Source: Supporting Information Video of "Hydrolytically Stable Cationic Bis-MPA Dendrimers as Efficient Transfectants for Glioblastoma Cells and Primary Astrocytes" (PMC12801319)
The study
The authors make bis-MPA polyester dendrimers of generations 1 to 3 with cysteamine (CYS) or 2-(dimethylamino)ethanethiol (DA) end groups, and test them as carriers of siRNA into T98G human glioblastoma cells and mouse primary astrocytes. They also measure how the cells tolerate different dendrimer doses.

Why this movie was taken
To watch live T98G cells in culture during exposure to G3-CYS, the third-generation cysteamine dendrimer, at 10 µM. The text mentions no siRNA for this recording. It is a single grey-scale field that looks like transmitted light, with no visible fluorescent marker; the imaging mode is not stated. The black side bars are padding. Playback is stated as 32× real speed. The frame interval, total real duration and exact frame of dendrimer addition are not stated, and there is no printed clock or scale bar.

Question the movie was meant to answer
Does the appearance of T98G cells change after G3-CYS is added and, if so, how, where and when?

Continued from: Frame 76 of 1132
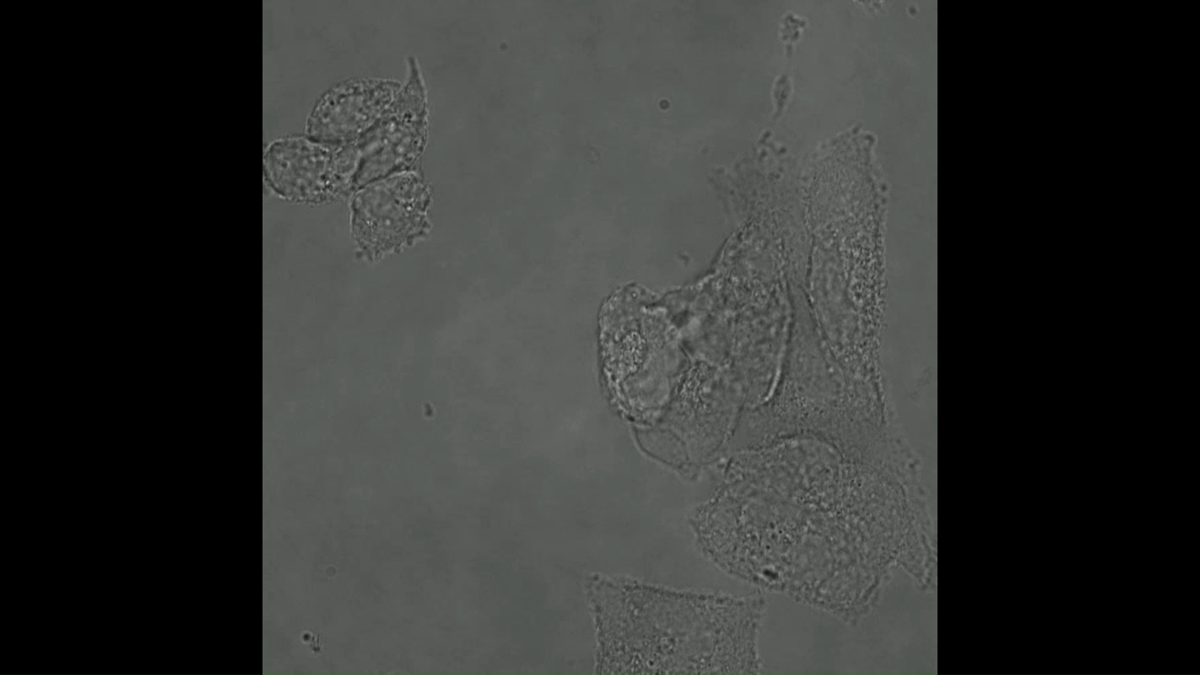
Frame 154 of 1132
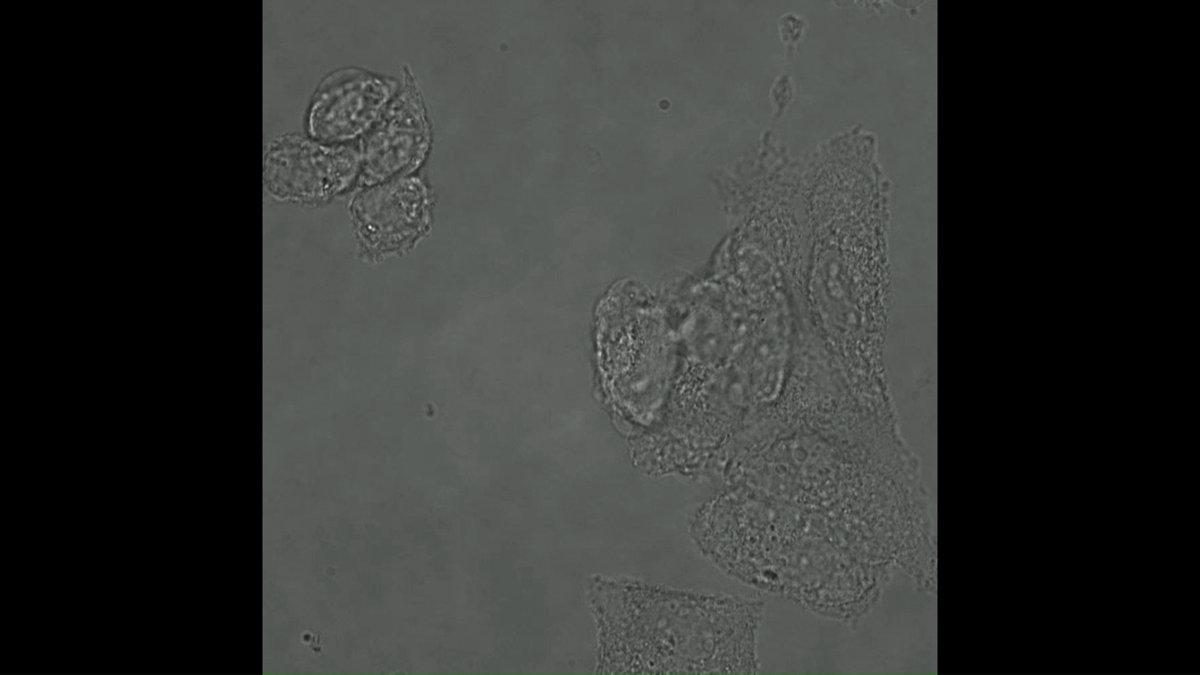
The T98G cells are now responding at the membrane and deep inside. Pale, granule-free arcs bulge past the old margins of the compact cell and the upper cell of the four-cell cluster, and another appears in the cleft beside the compact cell. These look like early blebs, where membrane parts from the actin cortex and fluid fills the gap. The upper cluster cell's granular body draws inward beneath its arc, and its neighbours' contacts sharpen as they round up.

In the spread cells, nuclei emerge gradually with distinct nucleoli, clearest in the elongated cell at the far side, while the fringed margins largely hold. Ion and water entry through membrane permeabilised by G3-CYS could cause both changes, by diluting cytoplasm and altering nuclear packing. Focus drift might add to nuclear contrast but does not explain the blebs.

Below the compact cell, the smooth lamella loses its inner arc, fills with granular texture and becomes uneven at its edge, so my bleb reading there looks wrong. No cell has visibly detached.

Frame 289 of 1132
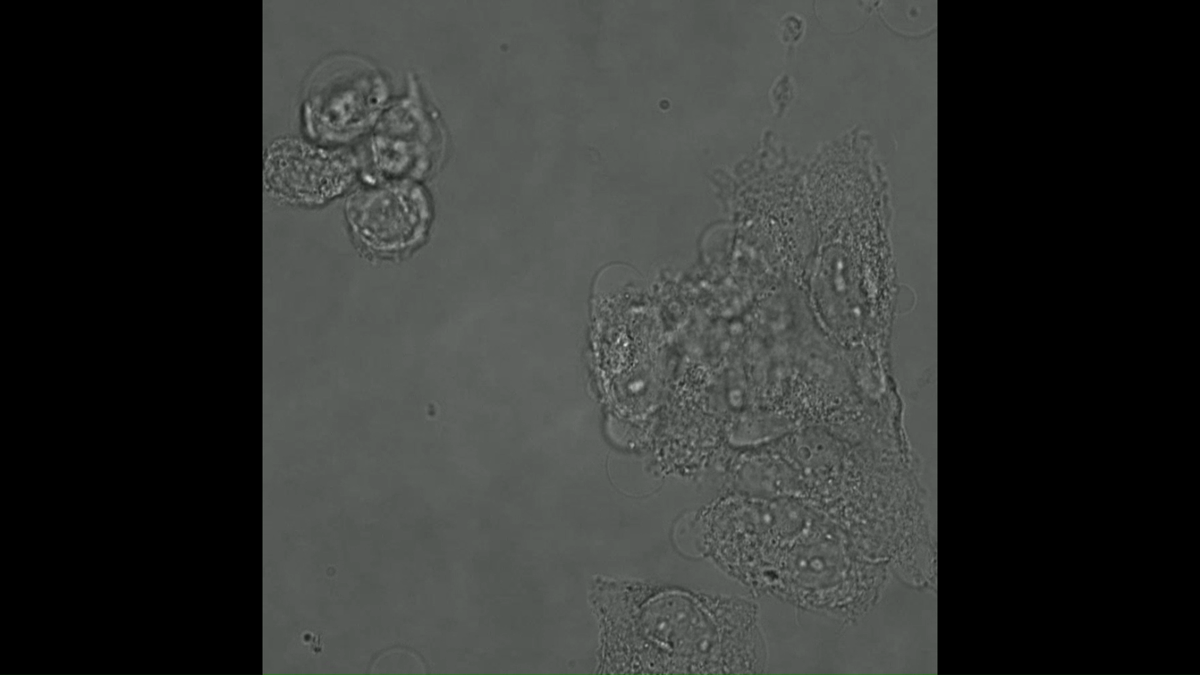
The T98G cells are now losing membrane–cortex attachment across the field. Smooth, granule-free blebs swell steadily from the compact cell, the spread group, the upper cluster cells and cells at the field's edges. They neither retract nor draw in organelles, unlike ordinary actomyosin blebs, which in other cells usually rebuild a cortex and retract within a minute or two. Their faintness suggests dilute contents. G3-CYS probably lets in ions and water faster than pumps can remove them, while the cortex weakens or detaches.

The cell bodies stay behind as granular, still-anchored remnants. The large cell's curved ridge fades early, and a clear pocket opens at its border with the lower cells, a bleb confined between neighbours or trapped fluid. Nuclear envelopes and nucleoli sharpen progressively, consistent with altered ion balance and chromatin packing; focus alone would not produce the blebs. The lowest cluster cell rounds up and loses much of its fringe.

This resembles swelling injury more than apoptosis, but permeability and death are not measured, and no bleb visibly bursts.

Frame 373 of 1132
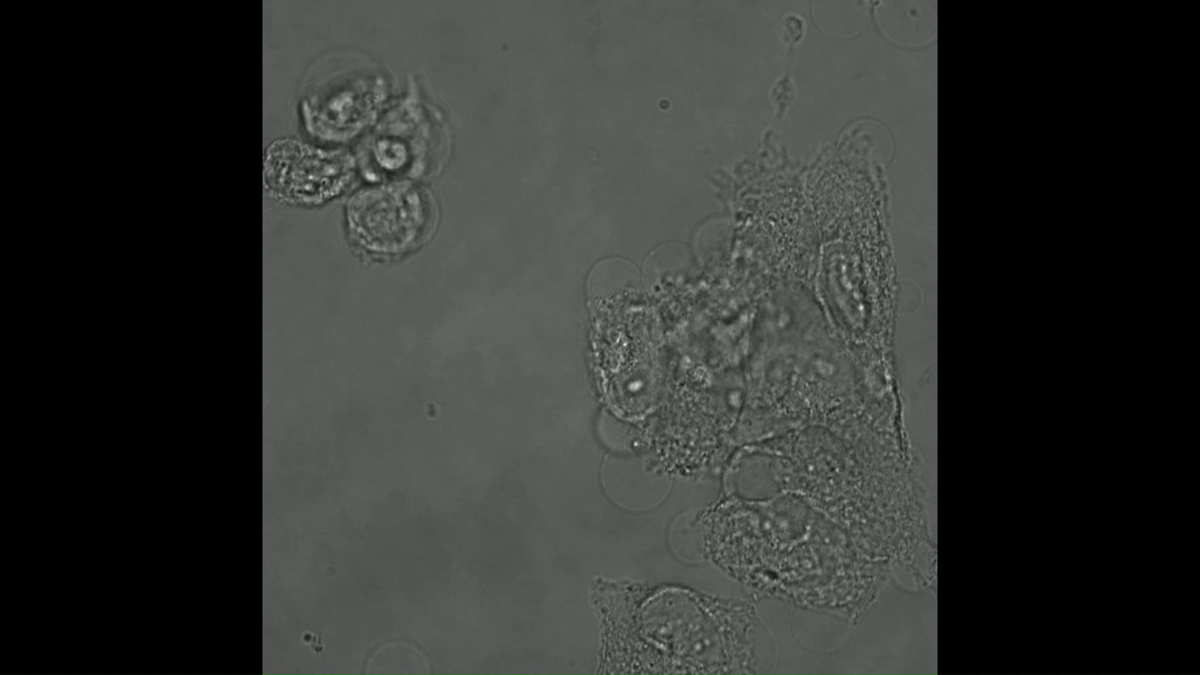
The T98G cells keep losing membrane–cortex attachment, and the injury now begins to reach the nuclei. Existing blebs expand slowly without retracting, over perhaps a minute and a half at an ordinary video rate; the one below the compact cell gains roughly a quarter in radius. New ones rise beside the compact cell, at the elongated cell's tip and along the lowest cluster cell. Sustained ion and water entry through G3-CYS-damaged membrane could inflate them, while the granular bodies stay anchored.

In the upper of the two lower cells, a rounded outline that held nucleolus-like spots becomes a clear, sharply bordered compartment as the spots end up at one side. It may be the nuclear outline with its contents drawing away; a vacuole is an alternative. A new line also divides the large cell's cytoplasm from top to bottom, perhaps a membrane pressed between neighbours.

The elongated cell's nucleus narrows and gains an inner contour. In the lowermost spread cell, a round nucleus with two bright nucleoli turns irregular from about frame 345 and loses its smooth outline by frame 373. Chromatin is probably compacting. Nearby bleb rims and granules stay sharp, so focus is a poor explanation. No bleb visibly bursts, and death remains unmeasured.

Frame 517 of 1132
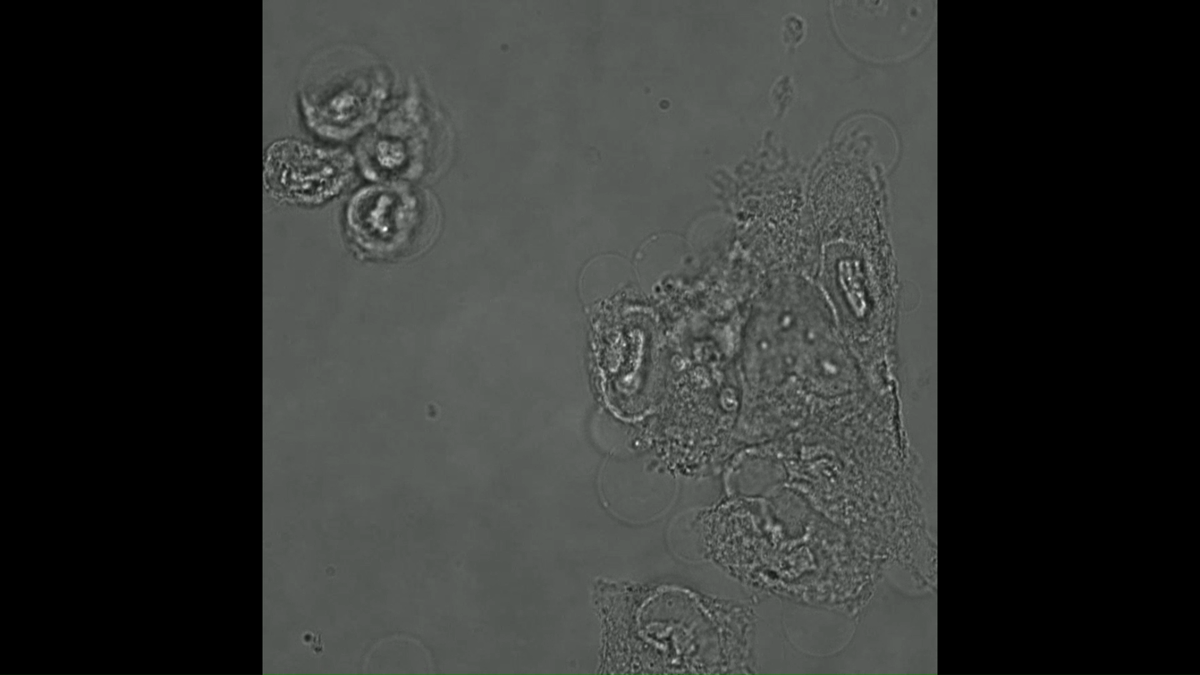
The T98G injury is now collapsing nuclei across the field, one cell after another, while the granular cell bodies stay anchored. The elongated cell's nucleus becomes a compact, sharp-edged mass inside a larger outline, probably the nuclear envelope. In the lower cells, rounded nuclear areas crumple into folds by about frame 421. The lowest cluster cell's becomes a bright, irregular mass at about 405–445, the compact cell's gathers into a crescent at about 421–469, and bright rounded bodies form where the thin cell's nucleus had been visible, by about 500. The staggered timing argues against focus alone.

This resembles pyknosis. In HeLa cells, ATP depletion compacts chromatin, and added calcium or magnesium does so in permeabilised cells [PMC3694102], so cation entry with ATP loss could explain it; G3-CYS binding DNA directly is more speculative. The large cell differs: a smooth oval with sharper, nucleolus-like spots emerges, perhaps a swollen nucleus, so the dividing line may be partly its envelope.

Most blebs enlarge slowly; the one below the compact cell gains about 15% in radius. At the field's upper corner, two touching blebs become one larger, smooth bleb within a few seconds, at about frames 487–491. The joint outline and its size favour fusion of their membranes over bursting. Viability remains unmeasured.

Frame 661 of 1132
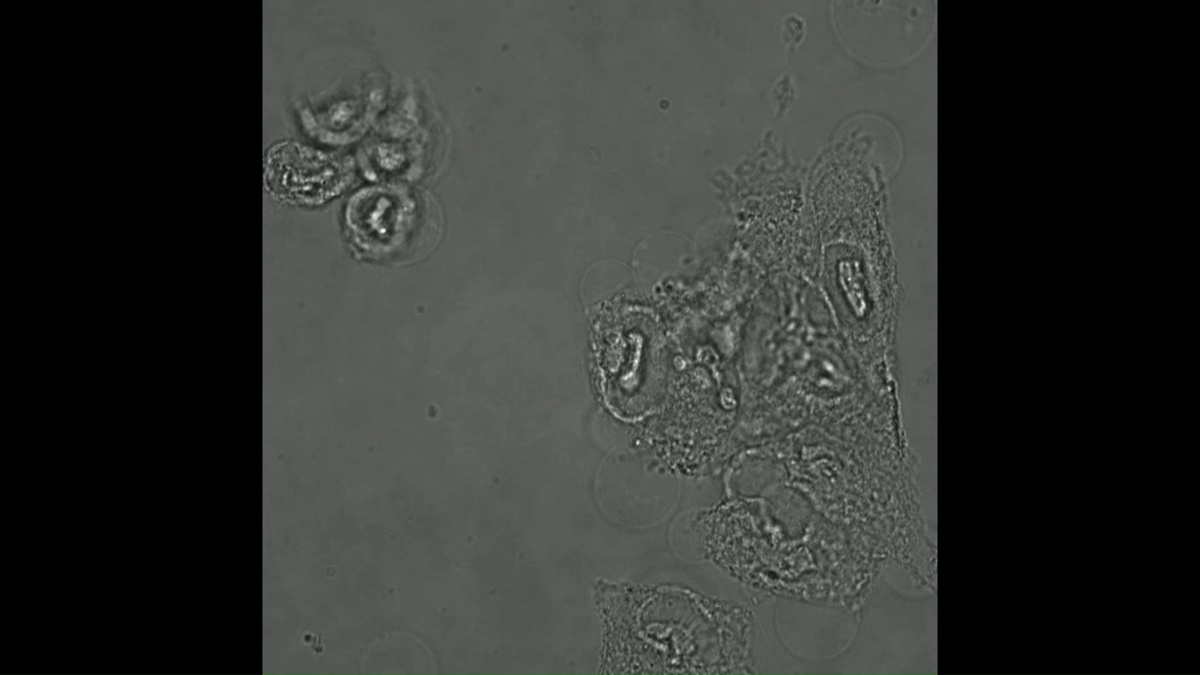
The large cell's nucleus is now probably joining the nuclear collapse, later than its neighbours. Its smooth oval, with a few nucleolus-like spots, becomes crowded with bright clumps and short folds at about frames 530–590, then changes little. This supports the oval being a nucleus that swelled first and is now compacting its chromatin, probably as cations enter and ATP runs down. The elongated cell's already condensed nucleus barely changes, so field-wide focus drift is a poor explanation. The compact cell's crescent only narrows and sharpens.

Between these two cells, the rounded bodies close up into a linked chain by about frame 565. They lie where a round nucleus with nucleolus-like spots was visible before, so a crumpled nucleus is more likely than merging vacuoles.

The blebs below the compact cell and at the lower edge of the spread group widen slightly without retracting, so membrane inflation has nearly levelled off as osmotic forces approach balance or the membrane runs short. Fine specks now appear within the outline of the bleb below the compact cell. They could be precipitated protein or debris inside, or particles stuck to its surface. The upper cluster cells and their blebs soften, probably through movement out of focus. The anchored bodies persist, and no bleb visibly bursts.

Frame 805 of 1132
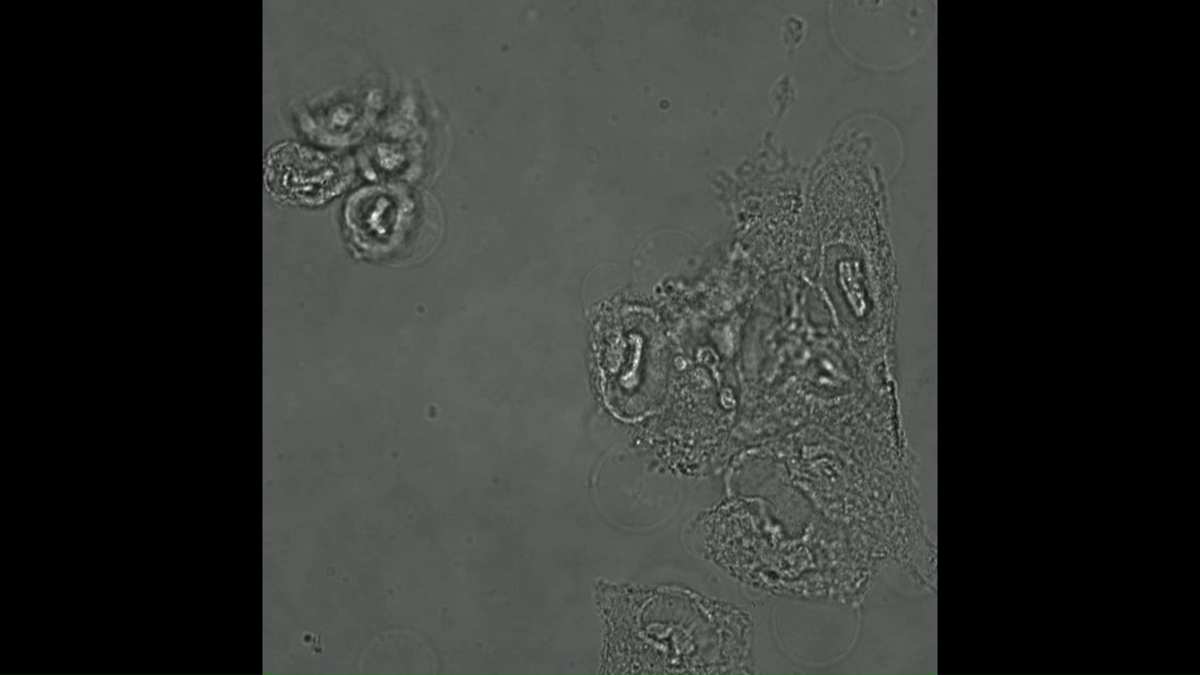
The T98G cells are nearing a standstill, with structure preserved but little sign of active physiology. Over roughly two and a half minutes at an ordinary video rate, the condensed nuclei, the crumpled chromatin of the large cell and the linked rounded bodies hold almost exactly the same form. Granules also keep their arrangement, whereas living cells normally reshuffle organelles over this time. ATP loss with halted motors and a gelled or cross-linked cytoplasm would explain this, though neither is measured.

The membrane still changes slightly. Blebs below the compact cell, beneath the spread group and at the field's edges widen a little, but the one at the spread group's lower-left flank draws closer to its cell and fades, as does the compact cell's upper bleb, slightly. So the levelling off I described is not uniform: residual osmotic inflow may continue in some blebs while others leak, or shift in focus. None visibly bursts, and no cell recovers its earlier shape.

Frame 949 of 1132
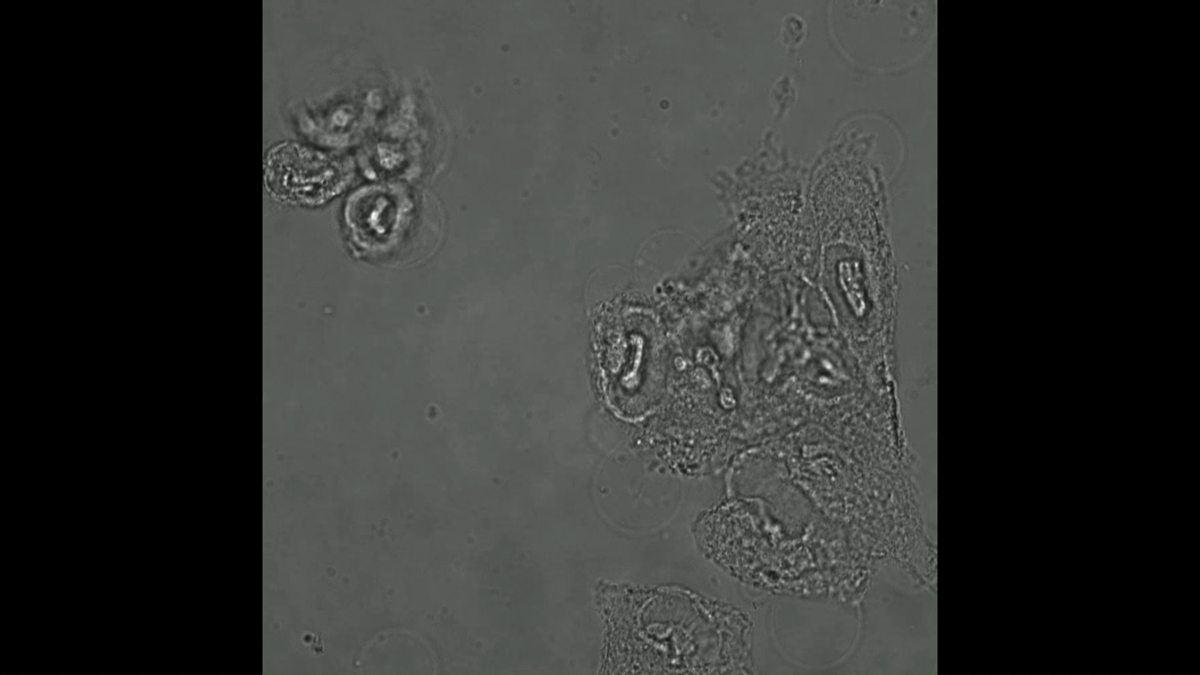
The T98G cell bodies have stayed structurally frozen for a further two and a half minutes or so at an ordinary video rate. The condensed nuclei, the large cell's clumped chromatin, the linked rounded bodies and the granules all keep their form, which strengthens the case for halted transport, probably from ATP loss.

Only the blebs still change, and in opposite directions. The one at the spread group's lower-left flank draws in gradually until its membrane nearly follows the granular body, and the compact cell's two upper blebs shrink slightly. Those beneath the spread group and at the field's edges widen a little. Because the deflation continues while nearby structures stay in focus, leakage now explains it better than a focus shift. Larger membrane lesions might let trapped solutes escape, removing the osmotic drive, while better-sealed blebs keep filling. Cortical retraction is less likely, since the body shows no renewed movement. No bleb visibly bursts.

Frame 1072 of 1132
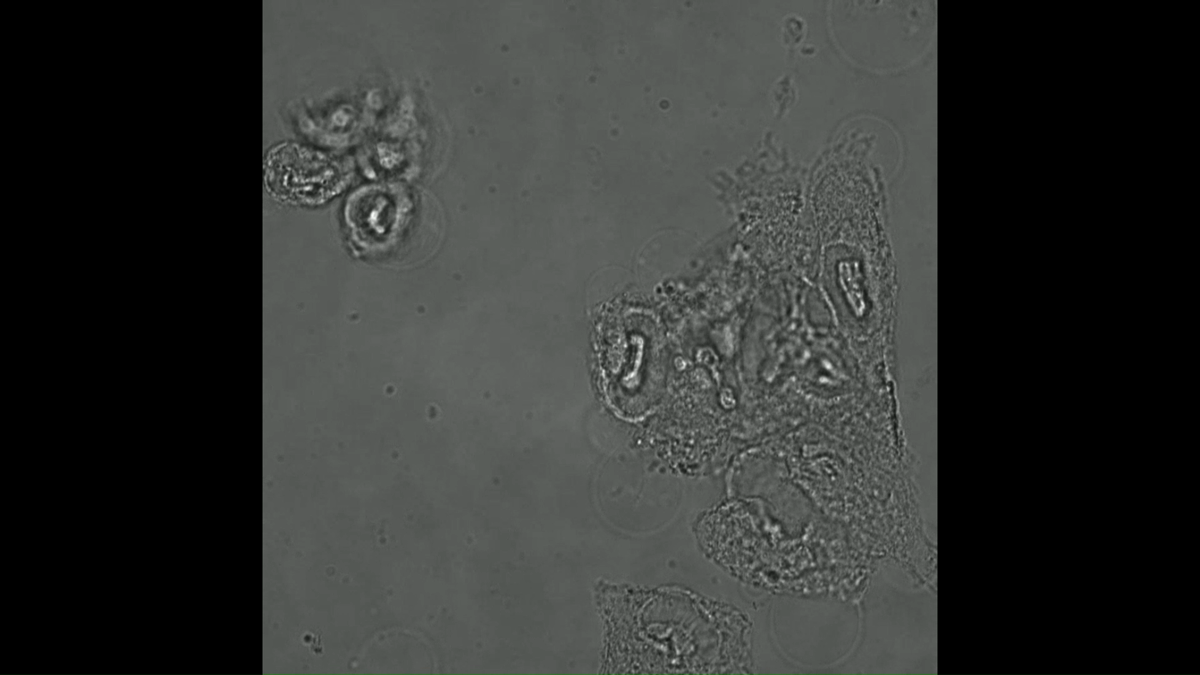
The T98G cells have reached a nearly static end state, with structure outlasting visible activity. Over a little more than two minutes at an ordinary video rate, condensed nuclei, clumped chromatin, linked rounded bodies and granules keep their form. Particles in the medium still move and settle, so the stillness belongs to the cells rather than the recording. This fits ATP-depleted cells with halted motors and stiffened cytoplasm, although ATP is not measured.

The blebs have now almost stopped too. The compact cell's upper blebs no longer shrink measurably, and those below it and at the field's edges widen barely, if at all, so the opposing changes I described have faded. Osmotic forces have probably run down as ions and small solutes equilibrated across leaky membrane. No bleb refills with organelles or retracts, so cortex repair is not evident. The sequence fits lytic membrane injury during G3-CYS exposure, but no bleb visibly bursts, and without a control or viability dye neither cause nor death is proven.

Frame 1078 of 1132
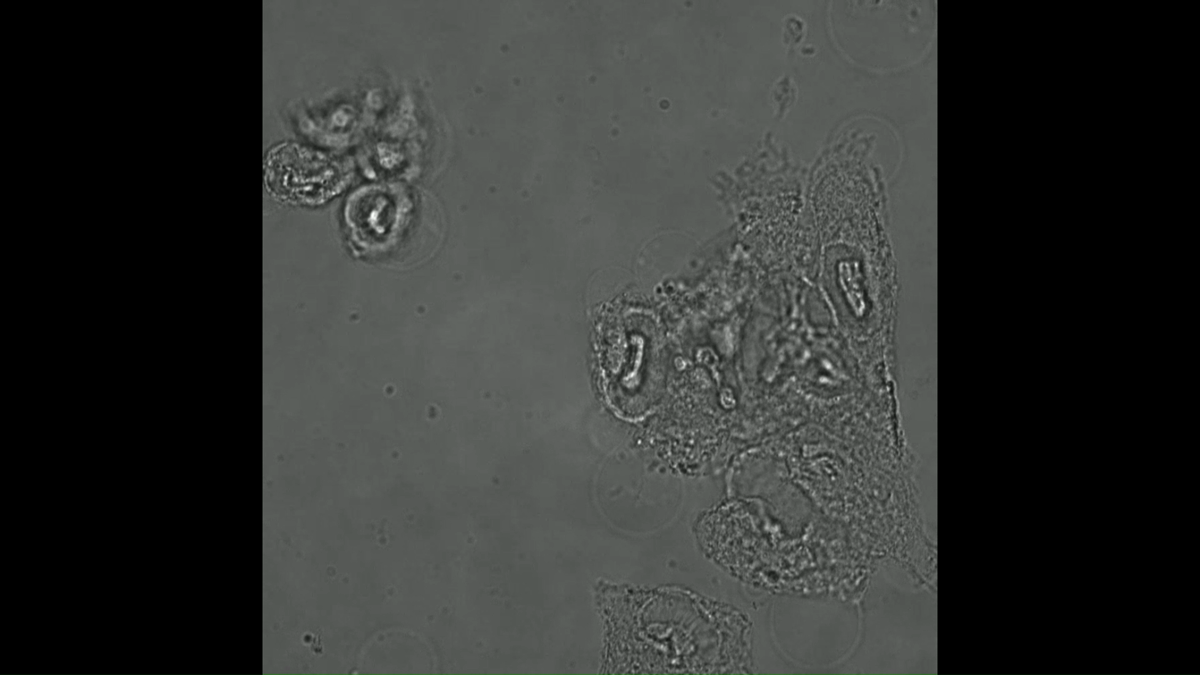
The T98G cells stay in the end state they had reached, with no visible step in the injury. The condensed nuclei of the compact and elongated cells, the large cell's clumped chromatin, the linked rounded bodies and the clear compartment beneath them all keep their form, and the granular cell bodies remain anchored. The pale blebs keep their outlines to within image variation, neither bursting nor retracting.

Only about six to eight seconds of real time would pass at an ordinary video rate. Even healthy cells might show little net change in that time, so this stillness adds almost nothing to the case for ATP loss, which rests on the longer intervals before. It shows only that no abrupt rupture or recovery occurs here. The persisting bleb outlines fit membrane that still forms a continuous envelope, though it could be leaky to ions and small solutes, which these images cannot test.

